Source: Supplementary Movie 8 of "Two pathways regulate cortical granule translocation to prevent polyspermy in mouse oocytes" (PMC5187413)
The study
The authors film live mouse oocytes during meiotic maturation to learn how cortical granules, the secretory vesicles whose release at fertilization modifies the zona pellucida, behave inside the cell, and which cytoskeletal and motor proteins matter.

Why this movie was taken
It is a fast, close-up recording of a small region at the edge of an oocyte; no inhibitor or mutant construct is mentioned. The oocyte expresses GFP-Rab27a (green), the marker for cortical granules, and Rab11a (magenta; mCherry-tagged according to the text), which marks a separate class of vesicles. Three panels show the same field: merge at left, then what appear to be Rab27a alone (middle) and Rab11a alone (right) in grey. The oocyte cortex runs across the upper part, with the outside of the cell above. Images are maximum projections of a few 0.65 µm confocal sections. There are 13 frames, about 2.2 s apart; the clock (seconds:hundredths) runs from 00:00 to 26:00. No scale bar is visible.

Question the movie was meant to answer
How do individual Rab27a granules near the cortex move over seconds, and how does their movement relate to Rab11a vesicles?

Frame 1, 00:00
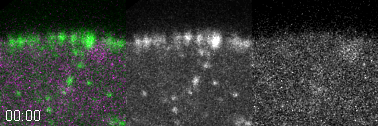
A maturing mouse oocyte stockpiles cortical granules beneath its plasma membrane, ready to be released at fertilization, when their contents modify the zona pellucida and help block further sperm. GFP-Rab27a marks the granules; Rab27 GTPases in other secretory cells recruit effectors that link vesicles to myosins or tether them at the membrane. Rab11a marks a separate vesicle class which, in mouse oocytes, is known to organize the cytoplasmic actin network and move outward along it using myosin Vb. The recording asks whether granules reach the cortex with their own motor, by association with moving Rab11a vesicles, or by drifting passively.

Much of the granule store is already in place here: Rab27a forms a dense, patchy band along the cortex, with one especially bright spot that is probably several unresolved granules. Deeper down, about ten separate puncta lie scattered in the cytoplasm, probably granules still to be delivered, and a few make a loose line leading toward the cortex. One still frame cannot show whether that line is a route. Rab11a is mostly weak and noisy, but a diffuse patch sits just under the cortex beside the brightest Rab27a cluster, and a fainter one lies near deeper granules. In a projection, such closeness does not establish attachment; shared movement would be stronger evidence.

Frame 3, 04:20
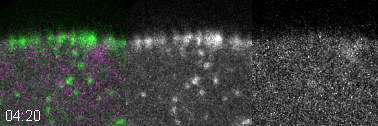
Over these four seconds the deeper granules mostly jostle in place, with little net outward travel. Both outer granules of the loose line hold position below the cortex, as if tethered or caged by the actin network, so the line is not yet acting as a moving file.

The clearest exception is a small Rab27a granule at the line's inner end. It moves outward in both two-second steps, about one and a half times its own width in all, and draws nearly level with its brighter, almost stationary neighbour while edging sideways away from it, so it heads for the cortex rather than for that granule. Neighbours moving differently argues against drift of the whole cell and suggests locally driven transport. Weak Rab11a signal lies near this granule at the start and end, so shared transport is possible but too close to noise to claim. A new punctum below the line probably entered the imaged slices from another depth.

At the cortex, the brightest Rab27a cluster broadens sideways while the band's total signal hardly changes, probably as crowded granules rearrange; this does not demonstrate fusion. The adjacent Rab11a patch stays put.

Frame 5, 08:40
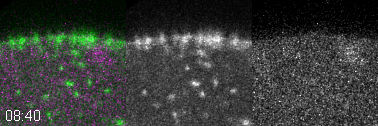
A single granule now makes a sustained run toward the cortex. The small Rab27a punctum that had begun stepping outward passes its brighter neighbour, then separates from it, covering nearly half its remaining distance to the cortical band along an almost straight path. Each two-second step is now about twice its own width, at least double the earlier steps, so the granule has switched from creeping to running. Two long, nearly equal steps in one direction favour motor-driven transport, probably by a myosin on actin, over random jostling.

That neighbour briefly resolves into two puncta, probably a pair of granules, and shifts slightly inward. The line's outer two granules remain nearly stationary, and another deep granule moves inward by about its own width, so cytoplasmic flow cannot easily explain the run.

No Rab11a spot above noise follows the traveller, weakening the case for shared transport, though a dim vesicle could be missed. The subcortical Rab11a patch persists in place, away from this route.

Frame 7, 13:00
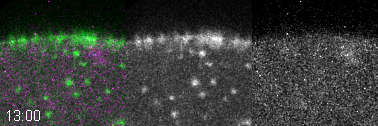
The travelling granule completes most of its delivery run: over two more outward steps it reaches the inner edge of the cortical Rab27a band, beside the outermost granule of the loose line. It has now taken four long steps in one overall direction, after two short ones the same way, and six outward steps without a reversal strengthen the case for motor-driven transport, probably by a myosin on actin. The latest step is a little shorter, perhaps because it is entering denser cortical actin. It also dims, which could simply mean a change in depth, so arrival is visible but docking is not.

The line's outer two granules still barely move although they lie closer to the cortex than the runner's starting point. Being near the cortex is evidently not enough; granules probably switch individually between held and moving states. The outermost one brightens clearly while staying in place, probably by coming into better focus or overlapping a second granule; the runner is still separate from it, so it is not the cause.

The traveller's former neighbour, two puncta earlier, now looks like one round spot, more likely from overlap than fusion. Rab11a again shows no spot tracking the runner, and its subcortical patch stays in place, so this run gives no evidence of Rab11a carriage.

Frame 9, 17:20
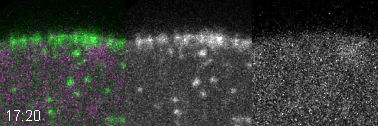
The runner's delivery ends without a visible docking event. At the inner edge of the band its Rab27a spot can no longer be followed, so it may have merged with the crowded cortical store or left the imaged slices. Release would be only one possible explanation, and nothing here supports it.

No other granule takes up an outward run. Several deeper granules shift by about their own width or less, mostly in the first two seconds, and in different directions: one sideways one way, another the opposite way, a third slightly outward. Such uncoordinated steps fit local jostling or brief pulls by the actin network better than bulk flow.

The line's outermost granule stays put. The one beneath it gains a faint companion, then becomes a dim, slanted streak, perhaps two overlapping granules, motion or a change in depth.

The diffuse Rab11a patch remains under the cortex, with no resolvable vesicle clearly accompanying these granules.

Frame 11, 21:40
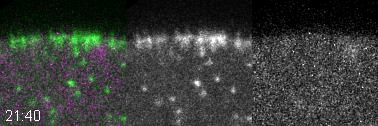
The granules are back to confined jostling, and none repeats the runner's sustained outward trip. Several deeper Rab27a granules step slightly outward in the first two seconds and then partly return, as expected for vesicles held in a springy, fluctuating actin network. One granule far to the side creeps the same way along the cortex in both steps, and the brightest granule's neighbour steps sideways once and stops; neither nears the membrane. The brightest granule itself stretches, then looks compact again, probably because overlapping granules shift or it moves during imaging.

The line's outermost granule, long separate from the cortical band, now looks dimmer and is joined to it by a short Rab27a bridge. Its inner end has barely moved, so this is not clear delivery; a granule from the crowded store, perhaps even the lost runner, may have come into view between them. Docking or fusion cannot be inferred.

The diffuse Rab11a patch stays put, and no Rab11a vesicle above noise accompanies these movements.

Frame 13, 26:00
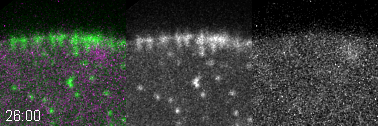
The deeper granules remain confined to short, uncoordinated steps. One Rab27a granule steps sideways about its own width and stops, undoing the creep it made just before; a blurred one sharpens as it shifts outward a similar distance, mostly in the first two seconds, so part of its move may be in depth. Two others ease slightly inward, which argues against a common flow.

The brightest granule resolves into a chain of two or three lobes, strengthening the idea that it is a cluster of overlapping granules. The line's outermost granule still sits at the tip of a Rab27a bridge to the band without advancing, so docking remains unproven. The cortical band keeps its patchy, short-columned arrangement, with most patches near their original places and no drop in the band's overall Rab27a signal, so there is no clear sign of release.

Overall, one granule ran outward while most were held. In melanocytes, Rab27a and its effector melanophilin recruit myosin Va [PMC7359353], and mouse cortical granules are reported to travel either by myosin Va on actin or by riding on Rab11a vesicles [PMC6531442]. The run seen here resembles the first route more. The Rab11a patch never moved with the runner, but this weak signal cannot exclude hitchhiking on dim vesicles.

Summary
A mouse oocyte stores cortical granules beneath its plasma membrane for release at fertilization. From 00:00, most Rab27a signal already forms a dense cortical band, while scattered granules remain deeper. Most of these jostle within one to two of their own widths for the whole 26 seconds, in uncoordinated directions, as if tethered or caged, probably by the actin network.

One granule behaves differently. It creeps outward until 04:20, then more than doubles its step length, passes a brighter, nearly stationary neighbour by 08:40 and reaches the inner edge of the band by 13:00. By 17:20 it can no longer be followed; joining the store and leaving the imaged slices are both possible. Six outward steps without a reversal, past stationary granules, argue against bulk flow and favour motor-driven transport, probably by myosin on actin.

From 21:40 a Rab27a bridge links a long-stationary outer granule to the band, without clear delivery. The brightest cortical cluster broadens early, but most patches keep their places and the band's overall signal stays nearly constant, so there is no clear release. A diffuse Rab11a patch stays beneath it.

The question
The movie answers the question partly. Individual granules mostly move by short, confined steps; one travels persistently outward, shown by its positions at 00:00, 08:40 and 13:00. In its fast phase it covers about two of its own widths every 2.2 seconds. There is no scale bar, but if the magnification matches a companion recording in which granules look the same size, that is roughly 0.5 µm/s. Directed transport can therefore occur while nearby granules stay put, but one run cannot say how common it is.

The relation to Rab11a is not fully settled. Weak Rab11a signal lay near the runner at the beginning, but no spot above noise followed its fast run, and the subcortical patch stayed away from its route. In a companion recording of a granule hitchhiking on a Rab11a vesicle, the carrier stands far above the noise, so a carrier that bright would probably have been seen here. A dim one cannot be excluded. Mouse cortical granules are reported to use both myosin Va on actin and carriage on Rab11a vesicles [PMC6531442]; this run fits the first better, but the movie does not identify the motor.

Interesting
1. Two granules near the cortex stay held while a deeper one runs past (04:20–13:00). Motor recruitment or tethering may switch granule by granule. I am confident of the contrast, unsure of the cause. Track many granules in 3D, with labelled myosin Va and actin, then disrupt each.

2. The Rab11a patch persists beside the brightest cortical Rab27a region (00:00–26:00), and a companion recording shows similar patches in another control oocyte and in one with myosin Vb inhibited. It could be a recycling-endosome cluster or a local site organizing actin or granule supply. Its persistence is clear; its function and link to the granules are guesses. Brighter Rab11a and actin imaging, photobleaching to test turnover, and comparison of granule density across many patches would help.

3. The cortical band is built of patches and short inward-pointing columns that largely keep their places (00:00–26:00). Granules may stack along actin bundles or be anchored at preferred sites. I am fairly confident that the patches persist, but not of the cause, because noise and projection could create columns. Super-resolution imaging of granules and actin, or electron microscopy, could test this, followed by acute actin depolymerization.

